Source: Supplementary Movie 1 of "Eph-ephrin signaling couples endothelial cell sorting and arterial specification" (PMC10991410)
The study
The authors use mouse retinas and cultured human endothelial cells to ask what the ligand ephrin-B2 and its receptor EphB4 do in artery formation, including how cells behave under fluid flow.

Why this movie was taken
It is the control of a set of three; the other two show cells after EPHB4 knockdown and after EPHB4 plus DACH1 knockdown. Human umbilical vein endothelial cells (HUVECs) treated with a non-targeting control siRNA were put, 24 h after transfection, in a gelatin-coated channel slide under laminar flow of 15 dyn/cm2 (arterial level). One panel, greyscale transmitted light with no fluorescent marker. The arrow gives the flow direction (upwards). Dots and lines are manual tracks of selected cells, not all cells, added afterwards: purple for cells scored as migrating with the flow, yellow for against it. One frame every 10 min for 24 h; clock in h:min. No scale bar visible.

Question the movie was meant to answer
How do control endothelial cells move relative to the flow direction over 24 h?

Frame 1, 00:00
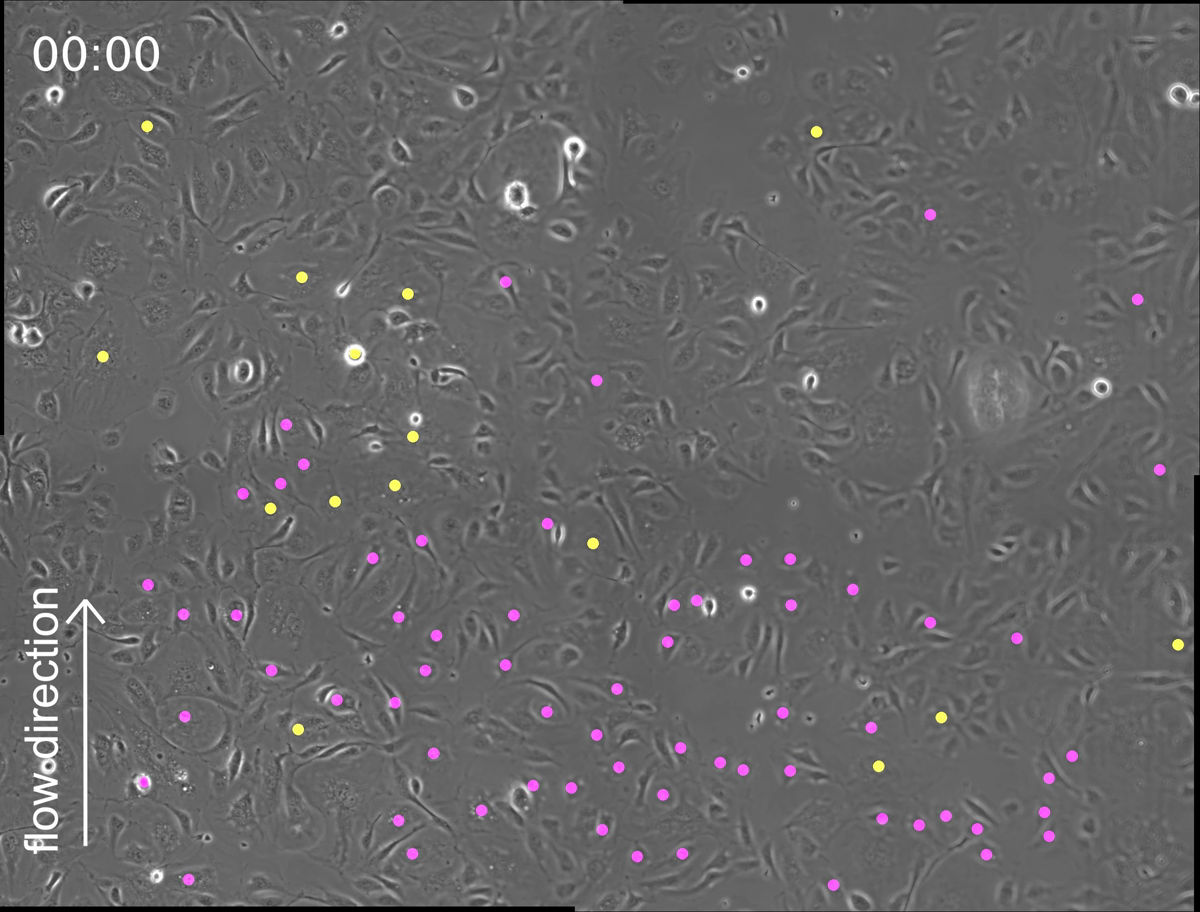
These human umbilical vein endothelial cells form a nearly continuous sheet, the cultured counterpart of a vessel's inner lining. From other work, endothelial cells sense shear through their surface and through junctional complexes containing PECAM-1, VE-cadherin and VEGF receptors. These signals reorganise actin, adhesions and front-rear polarity, so flow can both align cells and bias their crawling. In the developing retina, endothelial cells move against blood flow from veins and capillaries into growing arteries, and EphB4 and its ligand ephrin-B2 may tune that behaviour. This control, with EPHB4 untargeted, asks which way cells go under arterial-level shear.

At the start, the population shows no common axis: spindle-shaped cells with long processes point along, across and oblique to the flow, among broad, flat, granular cells. Contacts are extensive but packing is uneven, probably leaving room to crawl. A few rounded, refractile cells are either dividing or poorly attached; one frame cannot distinguish these.

No migration can be read yet. The track markers carry scores from later movement, and with-flow cells clearly outnumber against-flow cells among them. Because only selected cells were tracked, that ratio need not represent the whole sheet, so the paths themselves must be followed.

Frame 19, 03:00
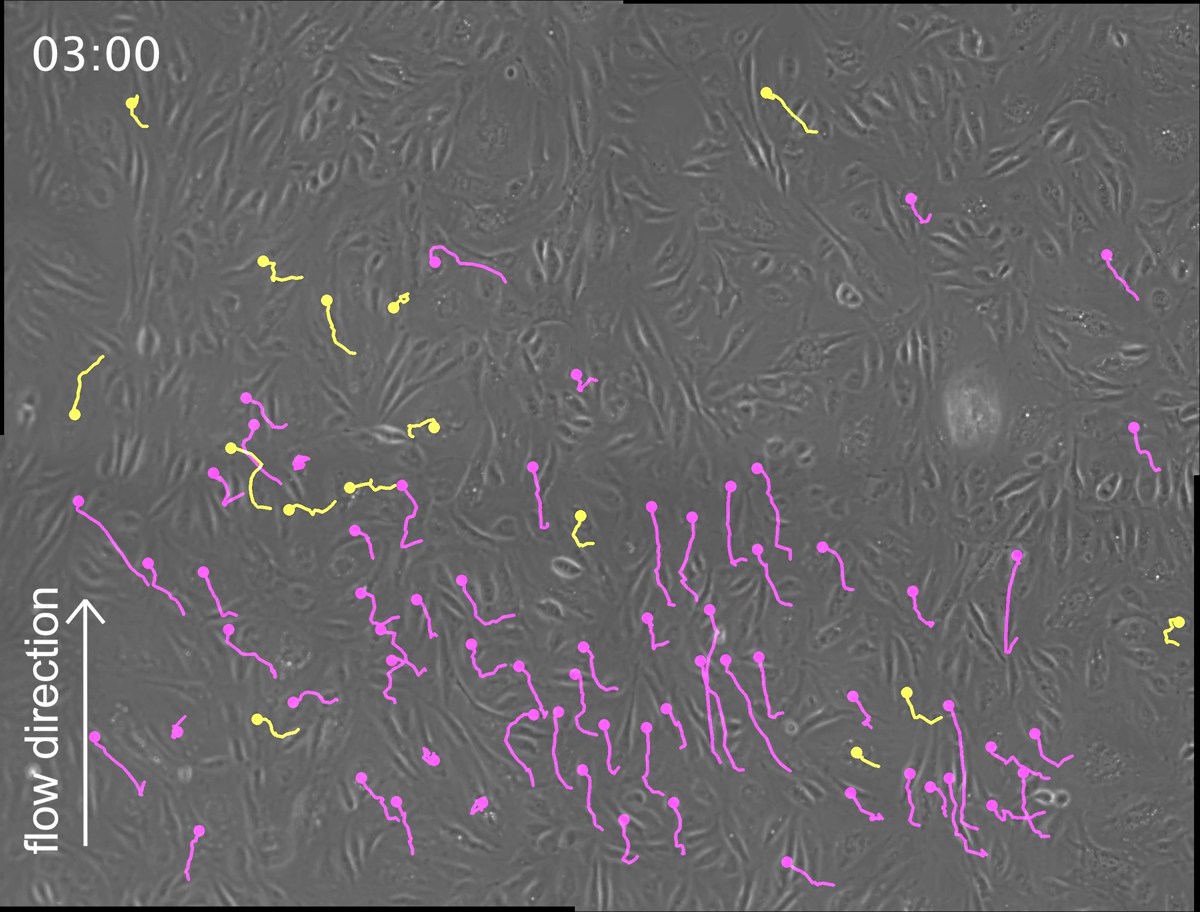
Within three hours most tracked cells are crawling with the flow, and unmarked cells in the downstream half shift the same way, so the bias is not confined to the marked cells. Neighbouring tracks extend steadily and nearly in parallel, suggesting a shared directional cue, perhaps reinforced by pull through cell junctions. A few cells, even close by, barely move or wander, so the response is heterogeneous. The sideways hook starting most tracks is field drift, which runs sideways and slightly upstream and so cannot create the downstream paths.

Cells scored as against-flow do not yet form an opposing stream: one clearly moves upstream, but several have moved sideways or even downstream. Their scores must depend on later movement.

The cells are also lengthening into spindles and beginning to line up with the flow: about half now lie within 30 degrees of the flow axis, against a third, the chance level, at the start. Many patches still point elsewhere. Actin and adhesion remodelling under shear probably drives this, though neither is visible. Most initially rounded cells are gone: some tracked ones stayed and flattened, so they were attached, while others may have washed away.

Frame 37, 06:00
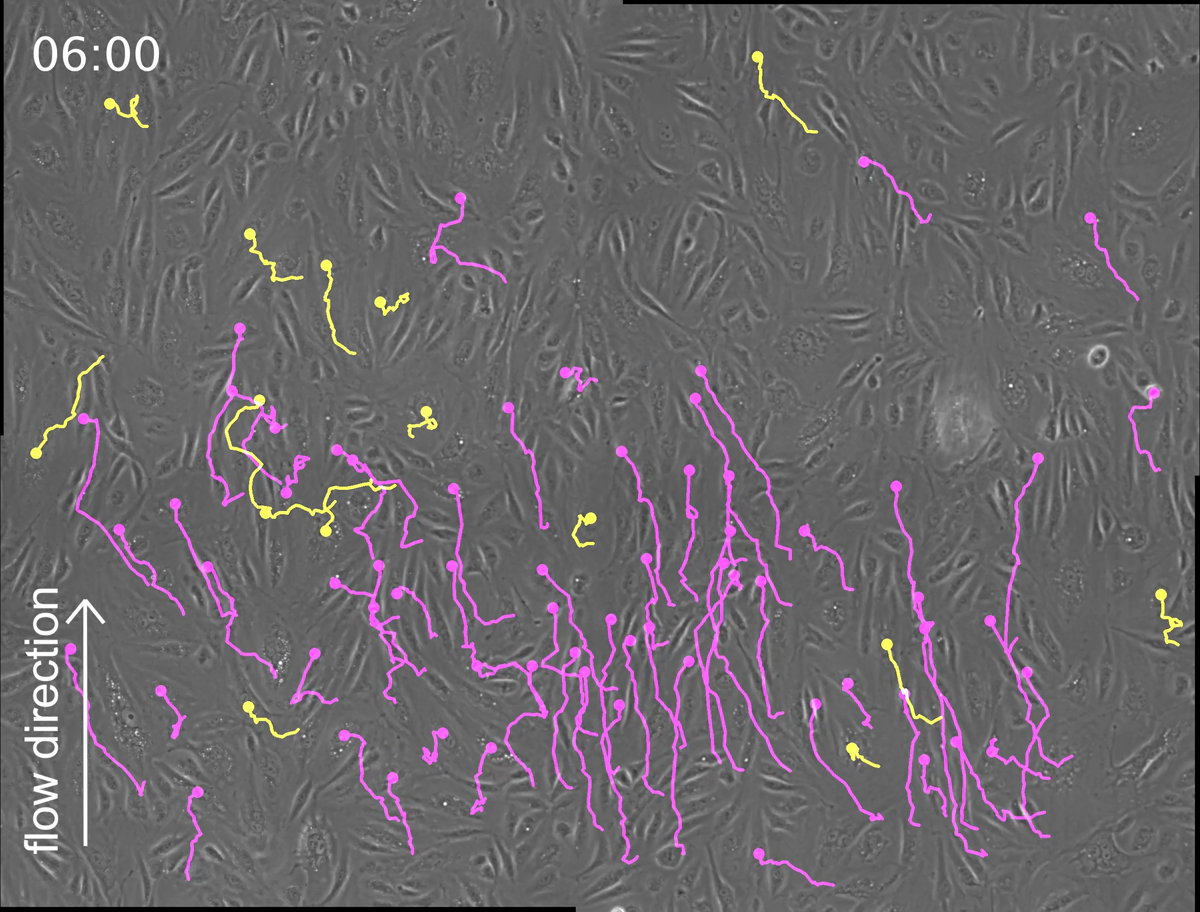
The tracked cells are committing to downstream crawling and move at their fastest so far: most with-flow tracks lengthen steadily, a typical cell covers about half as much ground again as in the first three hours, and some that had barely moved now set off. This delayed recruitment fits cells polarising at different times, probably as small GTPases bias protrusion downstream; in bovine aortic endothelium at this shear, active Rac gathers at the downstream edge (PMC5708838). Neighbours may also pull each other along, but these paths cannot separate that from a shared response to shear.

An opposing stream is still missing. One against-flow cell keeps drifting upstream and sideways and another turns upstream, but several others continue downstream or stay nearly in place, so their scores still await later movement.

Alignment with the flow is strengthening across the sheet, with well over half of the cells now near the flow axis, but misaligned patches remain. Fast directed migration therefore does not wait for complete alignment. Some rounding is clearly mitosis: around 05:20 untracked spindle cells in the central sheet round up and split into daughter pairs, one of which spreads again within about 20 min.

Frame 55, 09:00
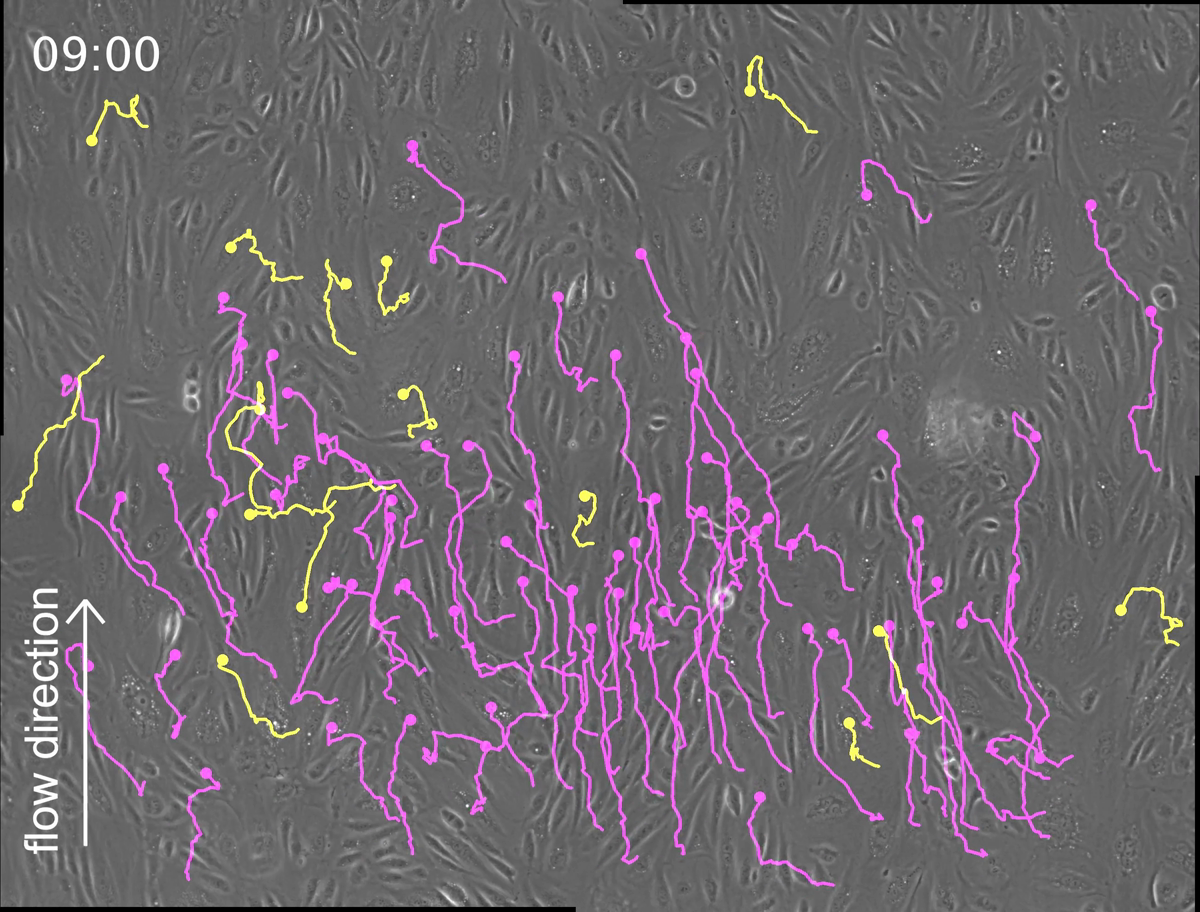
Downstream migration is still dominant, but polarity now looks adjustable rather than fixed. In the central sheet many with-flow tracks extend at much their earlier pace, and one cell that had jittered near its starting point for six hours sets off almost straight downstream, another case of late recruitment.

The against-flow class is finally beginning to separate. Six cells that had been drifting downstream or sideways turn back upstream, some only slightly, and two continue upstream. Others in this class still edge downstream, so they remain scattered individuals rather than a stream. A few with-flow cells reverse too, including one far downstream. Such turns probably reflect a new protrusive front forming, through contact with neighbours or a shift in Rac-RhoA balance; neither can be seen here.

The sheet has now largely aligned with the flow: about 70% of the cells lie within 30 degrees of its axis and few lie across it. Upstream and downstream crawlers share this axis, so alignment does not settle which end leads. Refractile, rounded cells and close pairs come and go, consistent with continuing mitosis, which may briefly interrupt crawling.

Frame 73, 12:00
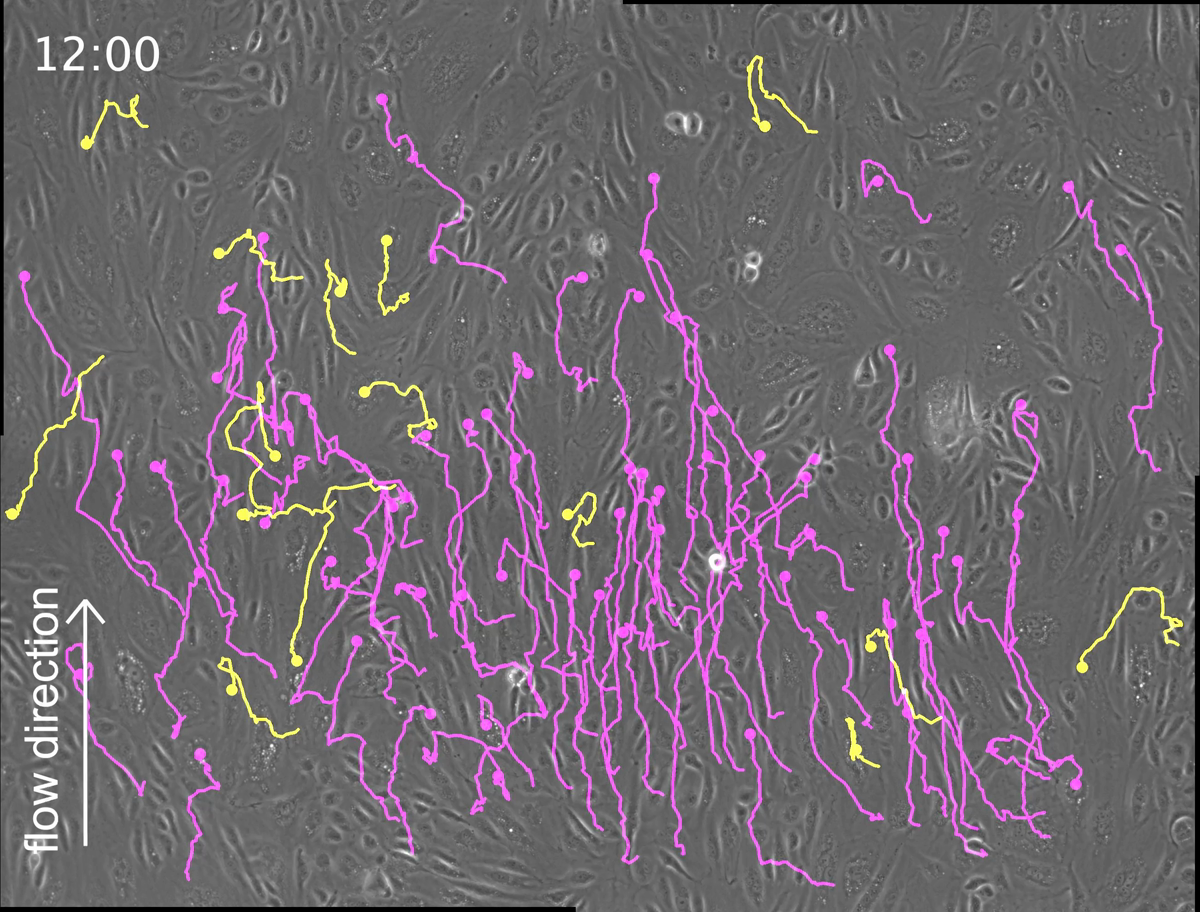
The endothelial sheet is now sorting into two behaviours: a large downstream-moving majority and a small minority that has turned upstream. The leading central cells still advance. Three travel almost in file, the second reaching about where the leader was three hours ago, which could reflect following through junctions or simply a shared shear cue. Not all persist: some with-flow cells have stalled or slipped back, while two neighbours veer obliquely together.

Most against-flow cells now crawl upstream, at least slightly, including several that had drifted downstream. One near the sheet's side edge is upstream of its start for the first time. A few still move sideways or downstream. Their staggered turns under unchanged shear suggest individual repolarisation, perhaps from differing shear sensitivity.

Division continues under flow: in the downstream half, two cells round up and each becomes a touching pair between 11:50 and 12:00. One central cell, however, stays rounded for all three hours, unusually long for ordinary mitosis; it may be arrested, dying or poorly attached.

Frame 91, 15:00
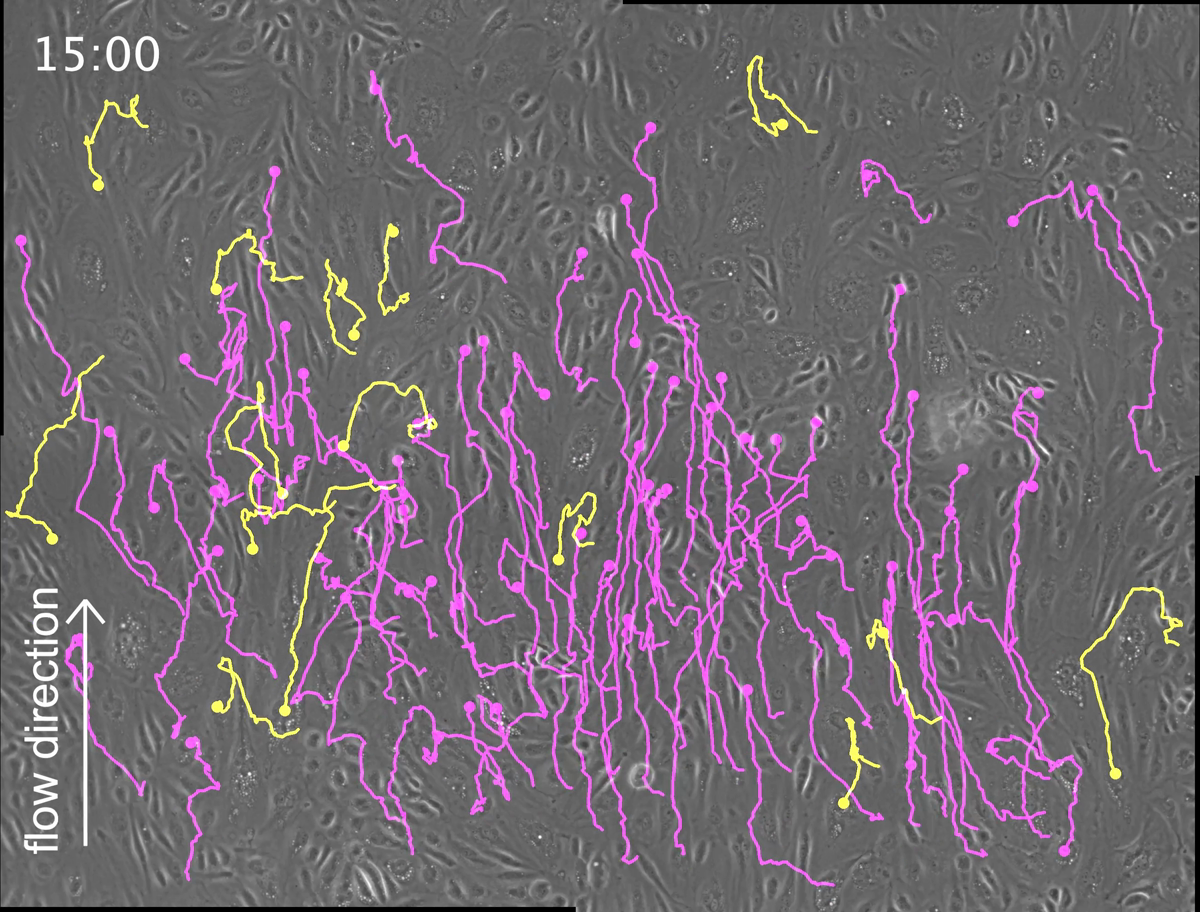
The against-flow cells are now acting as a distinct minority: most of the tracked ones crawl upstream over these three hours. One near the sheet's side edge covers more ground than the leading downstream cells, so going upstream is not simply slow drift. A few still only shuffle sideways or stay in place.

In the central sheet, an upstream-moving cell passes within about a cell width of a downstream-moving neighbour. Under nearly the same shear, they probably read the cue differently, and their junctions, if they touch, do not impose one direction.

The downstream majority persists, and the central file still advances, but it is slowing: a typical with-flow cell covers roughly a third of what it covered between 03:00 and 06:00, and unmarked cells slow too. About a quarter of the with-flow cells that can be followed slip upstream, so polarity stays adjustable.

The pairs born around 12:00 flatten within tens of minutes to about two hours, one into two neighbouring spindle cells. The long-rounded central cell vanishes within one 10-minute step after 13:10, too abruptly for ordinary spreading, so it was probably detached by flow.

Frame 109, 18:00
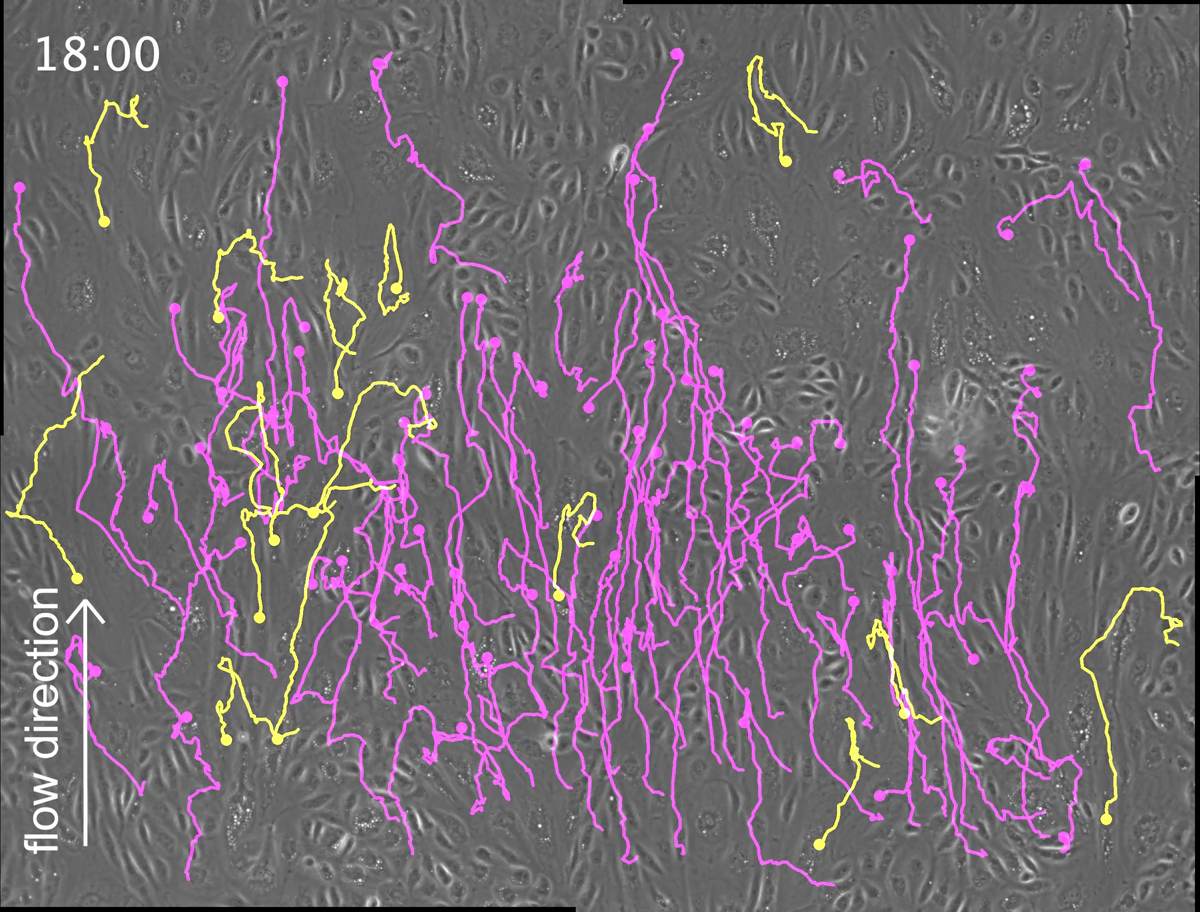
The against-flow minority has now consolidated: every tracked cell in this class ends the three hours farther upstream, including those that had only been shuffling. Their mostly steady paths suggest that each front, once turned, is stable for hours. This unanimity may partly reflect selection, since cells were scored on movement.

The downstream majority is less uniform. The central file persists, with its second cell again reaching about where the leader was three hours ago, and cells elsewhere still advance at a similar pace. Many other with-flow cells slow, loop or slip upstream, and unmarked cells now move downstream at less than half their pace of the previous three hours. Weakening polarity, crowding or adaptation to sustained shear could each cause this; these paths cannot separate them.

An untracked, elongated refractile cell beside the file also moves steadily downstream with a tail trailing behind, although a loosely attached cell could be pushed passively. Near the upstream edge, a tracked flat cell rounds up from about 16:20 and at 17:00 splits into two daughters that are spreading again by 17:20, so marked cells divide under flow as well.

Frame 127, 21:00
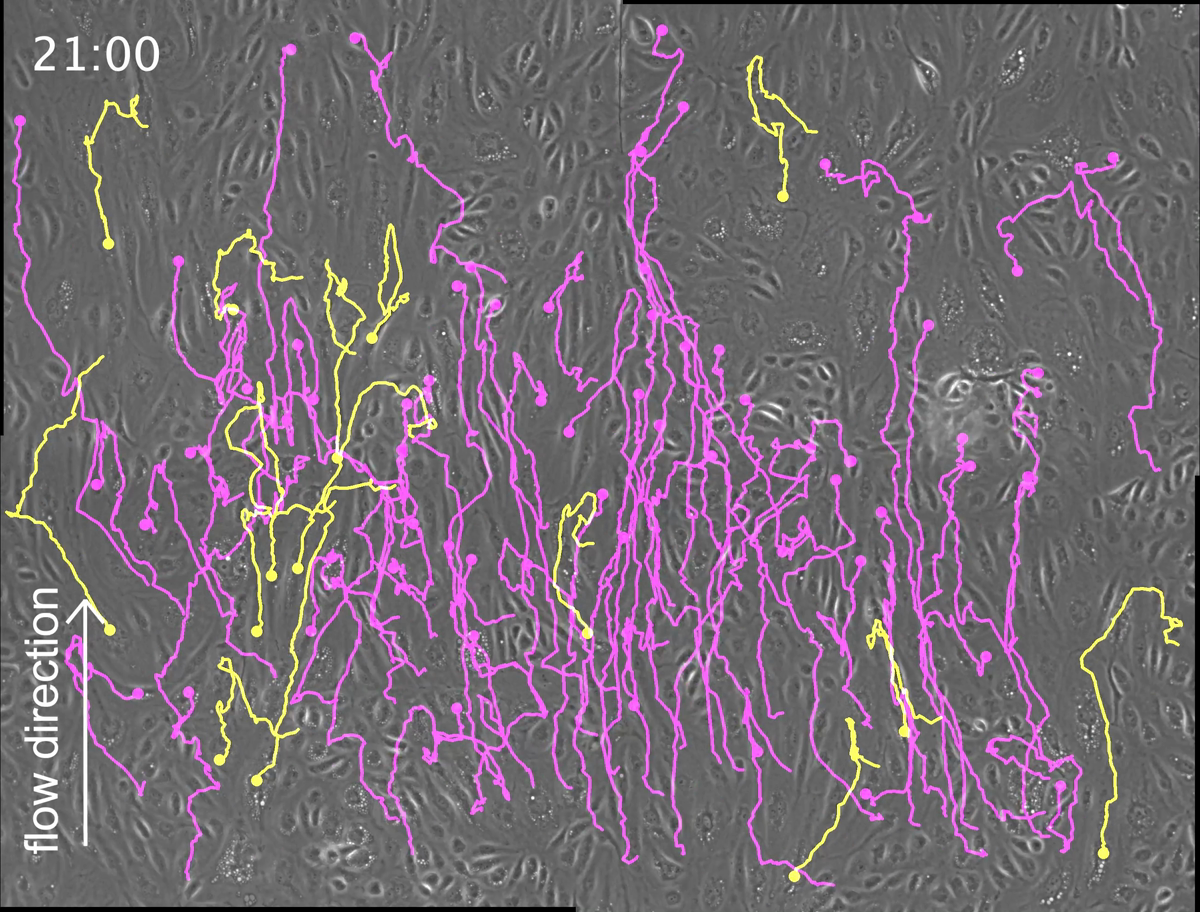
The against-flow minority is holding its polarity while the downstream majority stays slow. All but one of the tracked against-flow cells crawl farther upstream, at unequal speeds; the exception stalls and edges back downstream. The previous unanimity was therefore not absolute, though most fronts remain stable.

The central file is breaking step. Its leader advances only a short way. Its second cell slips back upstream until about 20:00, and the third overtakes it around 19:20 and veers obliquely; neither reaches where the leader was three hours ago. That weakens the case for strict following through junctions. A few with-flow cells elsewhere still move briskly downstream, while others turn sideways or upstream, including one near the sheet's side edge that retreats as far as the fastest upstream cells travel. Adaptation to sustained shear or crowding could each explain this.

The untracked refractile cell beside the file loses its hold except at its rear. Its rounded body is carried downstream from about 19:00 on a thin tail that stays anchored upstream; the body springs back around 20:20, then moves out of view, leaving the taut tail at 21:00. It is probably being dragged passively, stretched between flow and its last adhesions, so it is poor evidence for active crawling.

